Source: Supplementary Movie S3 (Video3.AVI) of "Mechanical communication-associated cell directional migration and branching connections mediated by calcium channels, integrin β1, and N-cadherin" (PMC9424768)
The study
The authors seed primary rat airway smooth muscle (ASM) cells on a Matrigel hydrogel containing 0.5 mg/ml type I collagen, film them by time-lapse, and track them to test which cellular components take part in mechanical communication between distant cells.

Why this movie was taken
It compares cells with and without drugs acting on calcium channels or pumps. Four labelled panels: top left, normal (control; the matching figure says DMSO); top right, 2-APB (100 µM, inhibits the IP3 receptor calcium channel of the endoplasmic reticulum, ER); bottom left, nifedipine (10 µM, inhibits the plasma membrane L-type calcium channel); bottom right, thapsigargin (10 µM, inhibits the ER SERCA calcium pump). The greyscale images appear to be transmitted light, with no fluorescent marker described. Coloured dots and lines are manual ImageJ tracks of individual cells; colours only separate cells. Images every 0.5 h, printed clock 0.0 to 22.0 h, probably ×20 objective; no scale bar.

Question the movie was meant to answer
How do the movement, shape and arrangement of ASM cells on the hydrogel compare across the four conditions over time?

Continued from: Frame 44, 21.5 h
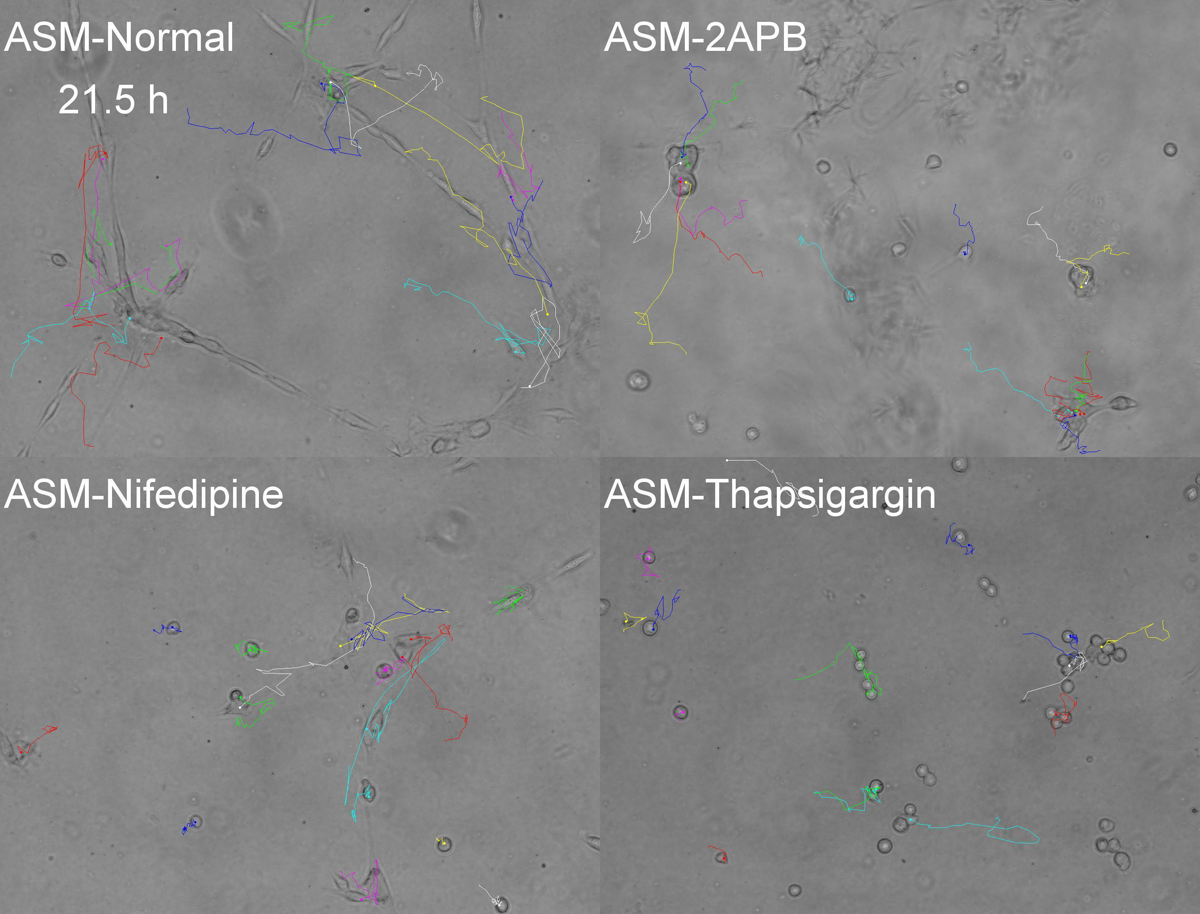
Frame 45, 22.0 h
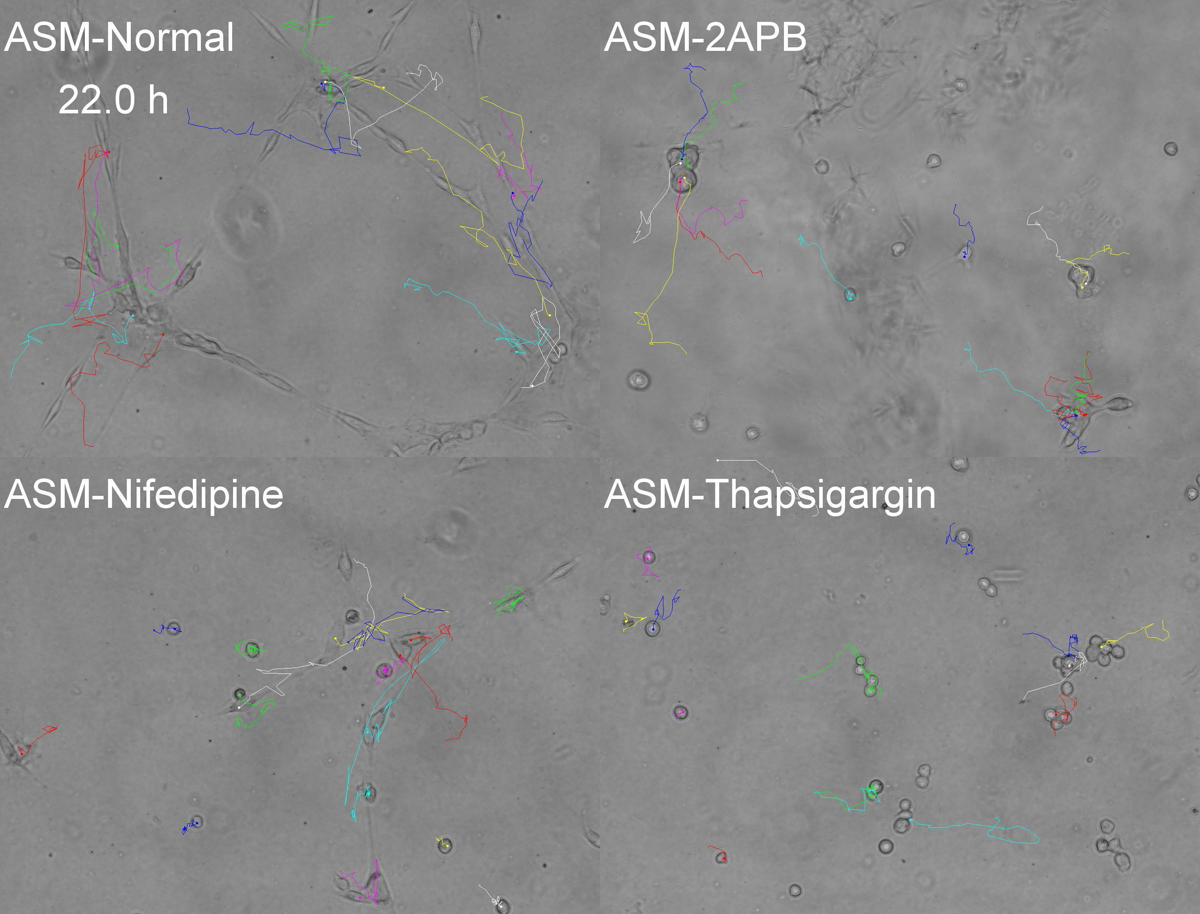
Rounded thapsigargin cells are still finding each other at short range without regaining a spread shape. One sphere drops into the group below it, the neighbouring group tightens into a rosette, the two pairs in the row of four press closer, and a doublet pivots. These spheres are therefore not inert, but loosely anchored cells held by mutual adhesion or residual contraction would look the same, and no bridge forms.

Control cells finish as a long-range network that still exchanges cells and probably still divides. Two touching spheres appear within the right-hand chain, while the tracked spindle beside it stays near its place and becomes harder to see. Rounder cells stand beside the left-hand column. The arc remains connected, but through thinner stretches at the hub end and toward its lower cells, so its links are not uniformly stout.

Nifedipine cells keep their hub and the lower part of their vertical line, although fine strands are hard to follow. The 2-APB groups only compact slightly. Overall, L-type entry seems dispensable for linking; IP3-receptor or SERCA block coincides with poor lasting extension, although 2-APB's off-targets, thapsigargin stress and unequal cell density limit that inference.

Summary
Airway smooth muscle cells adhere, polarise and pull on a soft gel; pull carried through matrix and cell contacts could guide distant neighbours, although neither force nor calcium was measured. Cells began mostly separate (0 h), and first links formed and broke by 1.5–2.5 h, several of them as cells rounded up and became doublets, so division probably explains much of this early loosening. Mitotic cells are known to weaken their matrix adhesion (PMC10104879). Control cells travelled along fairly straight paths into hubs by 8.5–9 h, joined them by a long arc at about 15 h, and ended with hubs, spindles and cables that still exchanged cells (22 h). Nifedipine cells built a long line by 8.5–9 h, opened gaps by 12.5–15.5 h, then regained a hub and vertical line by 18.5 h. Cells in 2-APB polarised slowly, yet made a lower-right line about two-fifths of the field width long by 6 h and a shorter upper-left chain by 15.5 h; both then drew in, to a small hub and a compact clump. Thapsigargin cells started the most spread and made links to about 6 h, but progressively rounded, with several doublets that stayed round, and ended as spheres in small groups.

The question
The movie answers this partly: the differences in shape and arrangement are clear, but their cause is not. By 15.5 and 22 h, control cells are elongated, mobile and joined across the field. Nifedipine cells form a sparser, less stable network, while several isolated cells stay round and nearly still. Cells in 2-APB move inward locally and end in compact groups, with a few processes remaining at the lower right. Thapsigargin cells move mainly early: their drawn tracks lengthen almost as much as the control's in the first 5.5 h, but only about a quarter as much in the last 5.5 h. Nifedipine tracks do the reverse, lengthening least at first and nearly as much as the control's at the end. Lasting networks therefore tolerate nifedipine better than the other two treatments. In the same kind of gel, knocking down α-catenin or Piezo1 also reduces directional migration and branch assembly (PMC11118126), so adhesion and force sensing are plausible links. Unequal density and starting shape (0 h), single fields, selected tracks, off-target effects and possible toxicity prevent attributing this to calcium signalling alone.

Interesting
First, thapsigargin cells still seem to divide (3.0 h and 10.5–12.5 h), but those doublets stay round to the end, whereas control daughters usually respread within about two hours. This could mean that rebuilding adhesion after mitosis needs a filled store, or that ER stress accumulates; in other cells thapsigargin can also arrest the cycle (PMC10734451), so these may be cells already committed. The rounding is certain, its cause is not. Washout, viability and stress markers, a nuclear label and paxillin imaging would help.

Second, both 2-APB chains extend and then draw in, the upper one collapsing between 15.5 and 22 h. Contraction may persist while adhesion or protrusion fails. I am confident of the collapse in the upper group, less so of the mechanism. Traction microscopy, with blebbistatin added at 15 h, and IP3-receptor knockdown would test it.

Third, several isolated nifedipine cells stay round while chained cells elongate (9–22 h), and one blebs for hours before becoming smooth again. Neighbours may promote spreading, or spread cells may simply find neighbours. Seeding at matched densities and pulling the gel with a probe beside lone cells would separate these.

